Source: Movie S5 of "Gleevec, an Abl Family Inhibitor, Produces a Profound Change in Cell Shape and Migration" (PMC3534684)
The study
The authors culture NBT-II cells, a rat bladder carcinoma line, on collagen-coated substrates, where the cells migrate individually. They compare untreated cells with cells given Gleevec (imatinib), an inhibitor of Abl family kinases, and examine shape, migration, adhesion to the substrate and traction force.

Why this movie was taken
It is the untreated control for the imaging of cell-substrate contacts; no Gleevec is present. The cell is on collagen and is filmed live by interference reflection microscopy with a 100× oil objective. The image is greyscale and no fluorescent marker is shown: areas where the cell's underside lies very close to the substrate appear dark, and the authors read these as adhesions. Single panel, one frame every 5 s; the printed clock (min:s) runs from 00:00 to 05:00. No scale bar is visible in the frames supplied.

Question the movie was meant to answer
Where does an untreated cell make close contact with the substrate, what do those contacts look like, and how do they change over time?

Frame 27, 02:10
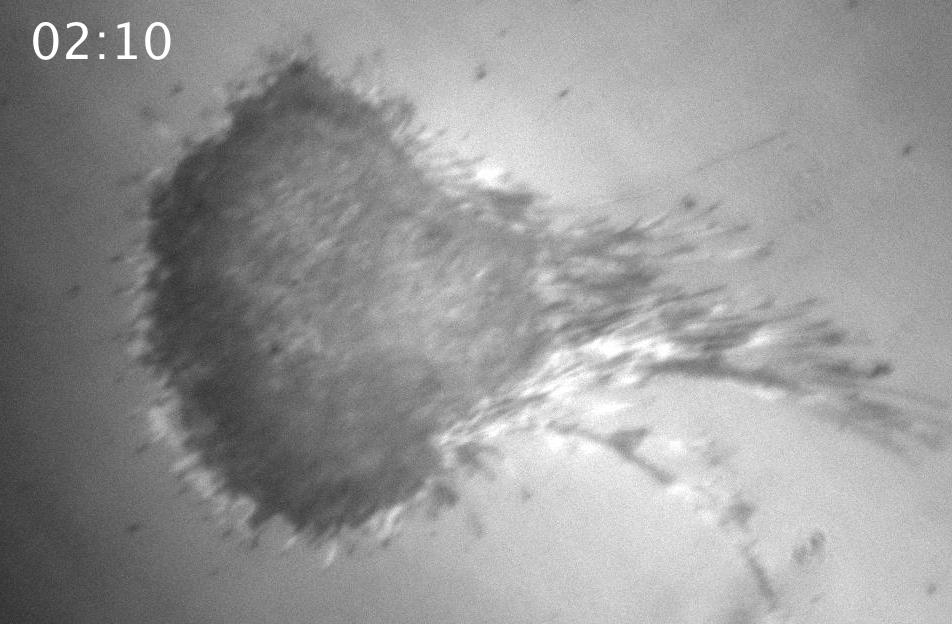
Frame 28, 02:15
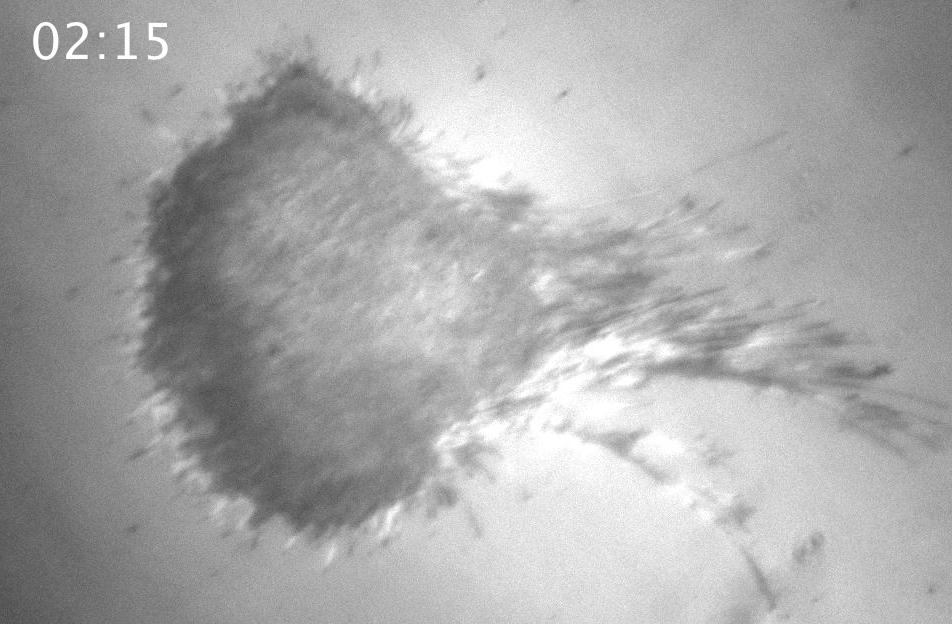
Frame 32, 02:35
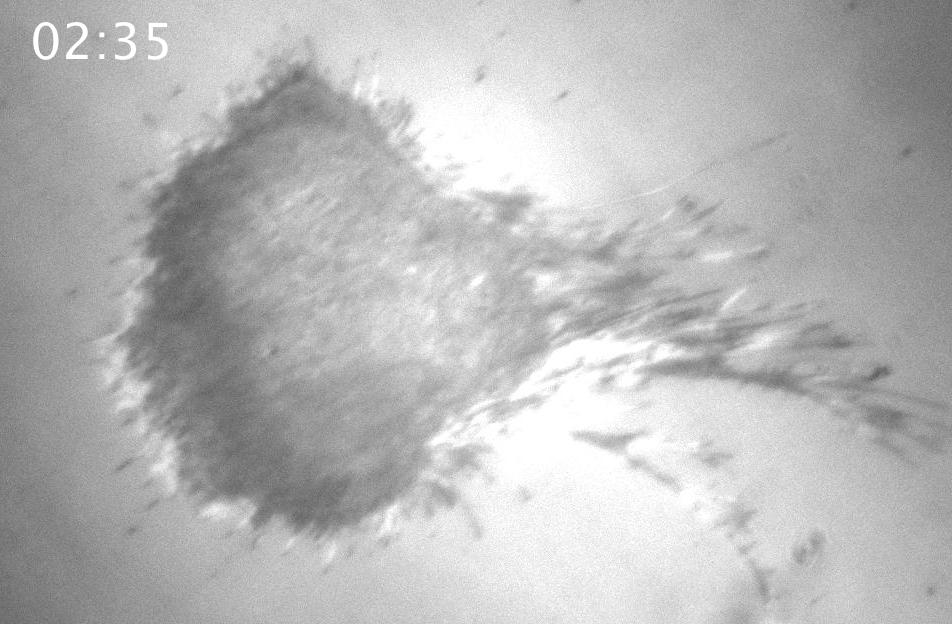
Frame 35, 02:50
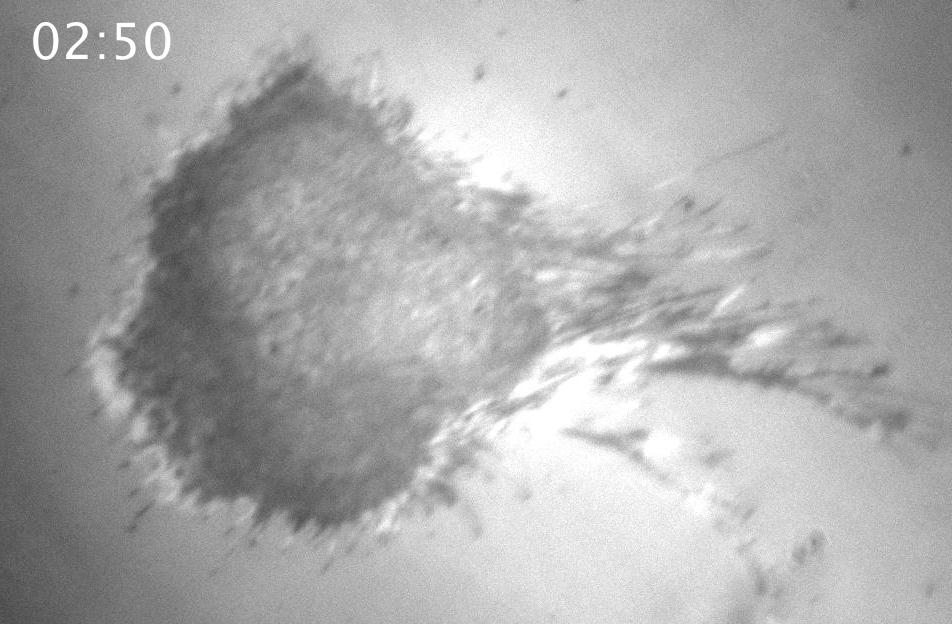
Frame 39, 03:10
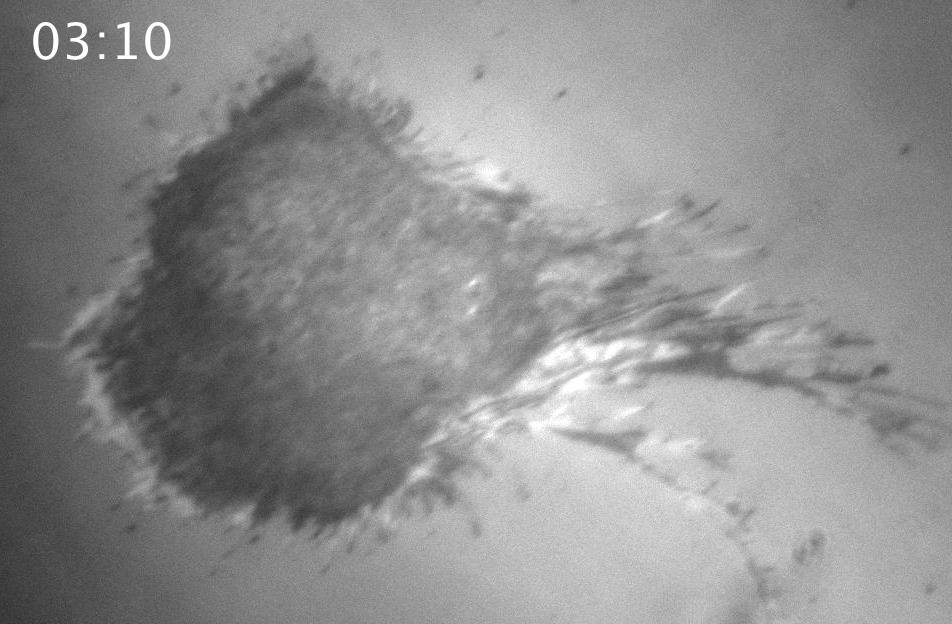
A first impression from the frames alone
Protrusion and contact formation run in two phases: the lobe edge stalls while contact catches up. Seen: the lobe edge moves out quickly between about 02:10 and 03:25, with a wide bright lip ahead of the dark zone. The lobe tip then hardly advances, while the dark zone moves out under the lip and the lip narrows by 04:20. Meanwhile the lower corner keeps pushing out. Inference: the ventral membrane settles in a consolidation phase after a protrusion burst, so the delay between edge and contact is measurable and could depend on Abl activity.

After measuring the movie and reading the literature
Cell edge slows while close contact catches up
At one bulge on the front of one crawling bladder-cancer cell, the edge rushed out for about a minute and then nearly stopped, while the zone of close contact behind it kept moving for about 40 seconds and closed roughly half of the gap.

What cannot be tested comes first. The movie has no membrane or adhesion marker, one wavelength, and one control cell. Whether contact stops the edge, and whether Abl activity matters, are open. The count is one lobe event in one cell.

In interference reflection the underside is dark where it lies close to the collagen, and the moving margin carries a bright lip beyond that zone. Drift is negligible. Below the lobe's tip spike the outer lip edge advanced about 60 px in 55 s, then 16 px in 90 s. The dark front moved at about 45 px/min during the burst, held about 40 px/min for another 40 s, then slowed too. The gap peaked at f42-43 and ended 40-50% smaller at nine of nine threshold pairs. After the burst the outer edge moved less than the dark front in 9 of 10 lobe rows, but in 3 of 10 flank lines and 0 of 6 corner lines in the same frames. A frame-wide focus or lamp change would not do that. Flank and corner show the same order later, in 9 of 11 and 8 of 8 lines.

Several measurements weaken a strict two-phase picture. The contact zone advances throughout the burst. On oblique lines the gap hardly changes and the bootstrap intervals include zero. Around 04:20-04:30 the lip is dim, its outer limit is poorly defined, and the gap rebounds by a few pixels. Part of the narrowing noted at 04:20 is dimming.

The simplest biology is the familiar cycle in which a thin lamellipodium extends, adhesion forms beneath, and the boundary behind moves up. Here the dark front as adhesion is inferred from the paper's fixed-cell colocalisation, and a change in lamellipodium thickness could also alter the lip.

The one Gleevec cell shows burst, stall and catch-up on 4 of 11 adjacent lines, with no general relation between lip width and speed. The behaviour is therefore not confined to the untreated cell, and two cells cannot reveal a drug effect.

The source paper, in the passages and figures examined, neither describes nor plots this. The nearest paper already describes lamellipodial protrusion followed by advance of the lamellum boundary, with transient lamellipodium narrowing; another shows edges that advance and then pause, in live interference reflection; sideways-travelling protrusion is also known. What remains new is a label-free delay of about 25-60 s in one NBT-II cell: real, modest and expected.

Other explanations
1. Focus or illumination artefact, 0.05: both vary, but in the same frames the lobe lip fades while flank and corner lips stay bright, and lobe and corner lines behave oppositely.

2. Optical thickness effect, 0.3 as a contributor: a very thin lamellipodium can look bright through interference from its upper membrane (established optics), so a dimmer lip could mean a change of thickness. Not excluded. It would affect the outer limit of the lip more than the dark edge.

3. Lip lifts or retracts (ruffle), 0.1: the dark edge does move out and the outer edge in the lobe does not fall back, against it as main cause. In the upper lobe the outer trace does fall back 6-7 px late, so it is possible there.

4. Protrusion sweeping sideways past fixed lines, 0.25 as a contributor: the dark edge starts moving at f17-25 in the lobe and f42-46 at the corner. Compatible with the main reading.

5. Geometry of the measuring line, 0.15: the closure is clear on horizontal rows and weak on oblique lines (29 vs 34, 38).

6. Constant separation (the stated refuter): rejected for horizontal lobe rows, not firmly rejected on oblique lines.

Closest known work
Nearest, PMC2535565 (opened at passages): edge extension is a cycle of lamellipodium protrusion, new adhesions, advance of the lamellum boundary, then new protrusion; boundary advance was often associated with a transient decrease in lamellipodium width. Same order of two boundaries. Differs: actin flow and paxillin rather than IRM contact, spreading cells, not NBT-II.

PMC4167701 (opened at passages): lamellipodia advance then pause at filopodial adhesions, which mature; includes live interference reflection of HFF edges with kymographs (Fig S4, Video S10). Differs: follows filopodial adhesions, not the width of a bright lip.

PMC3914813 (opened at passages): model, with review of protrusion-retraction cycles and lateral waves along the edge; covers the staggered lobe-then-corner timing.

PMC3086868 and PMC3206032 (title and opening only): related, not the same measurement.

What is left as new: only the label-free measurement of the delay in one migrating NBT-II control cell.

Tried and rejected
Outer-edge tracers with thresholds near noise gave jumping traces and were discarded. Tip rows crossing the filopodium-like spike were not used for the main numbers. Lip width from averaged oblique profiles at f53-55 was rejected because the lip peak is only 7% above background. A general lip-width/speed rule: strong in S5 (rho 0.66 with dark-edge speed) but inflated by the early lip-free period, absent in S6; no rule claimed. The first S6 flat-field was poor; redone with local background. A simultaneous catch-up along the whole margin was tested and rejected: 0 of 6 corner lines and 3 of 10 flank lines at f40-52. A control-versus-Gleevec comparison of lag was not used: one cell each. Paxillin kymographs in S7 carry no outer-edge marker and were not used.

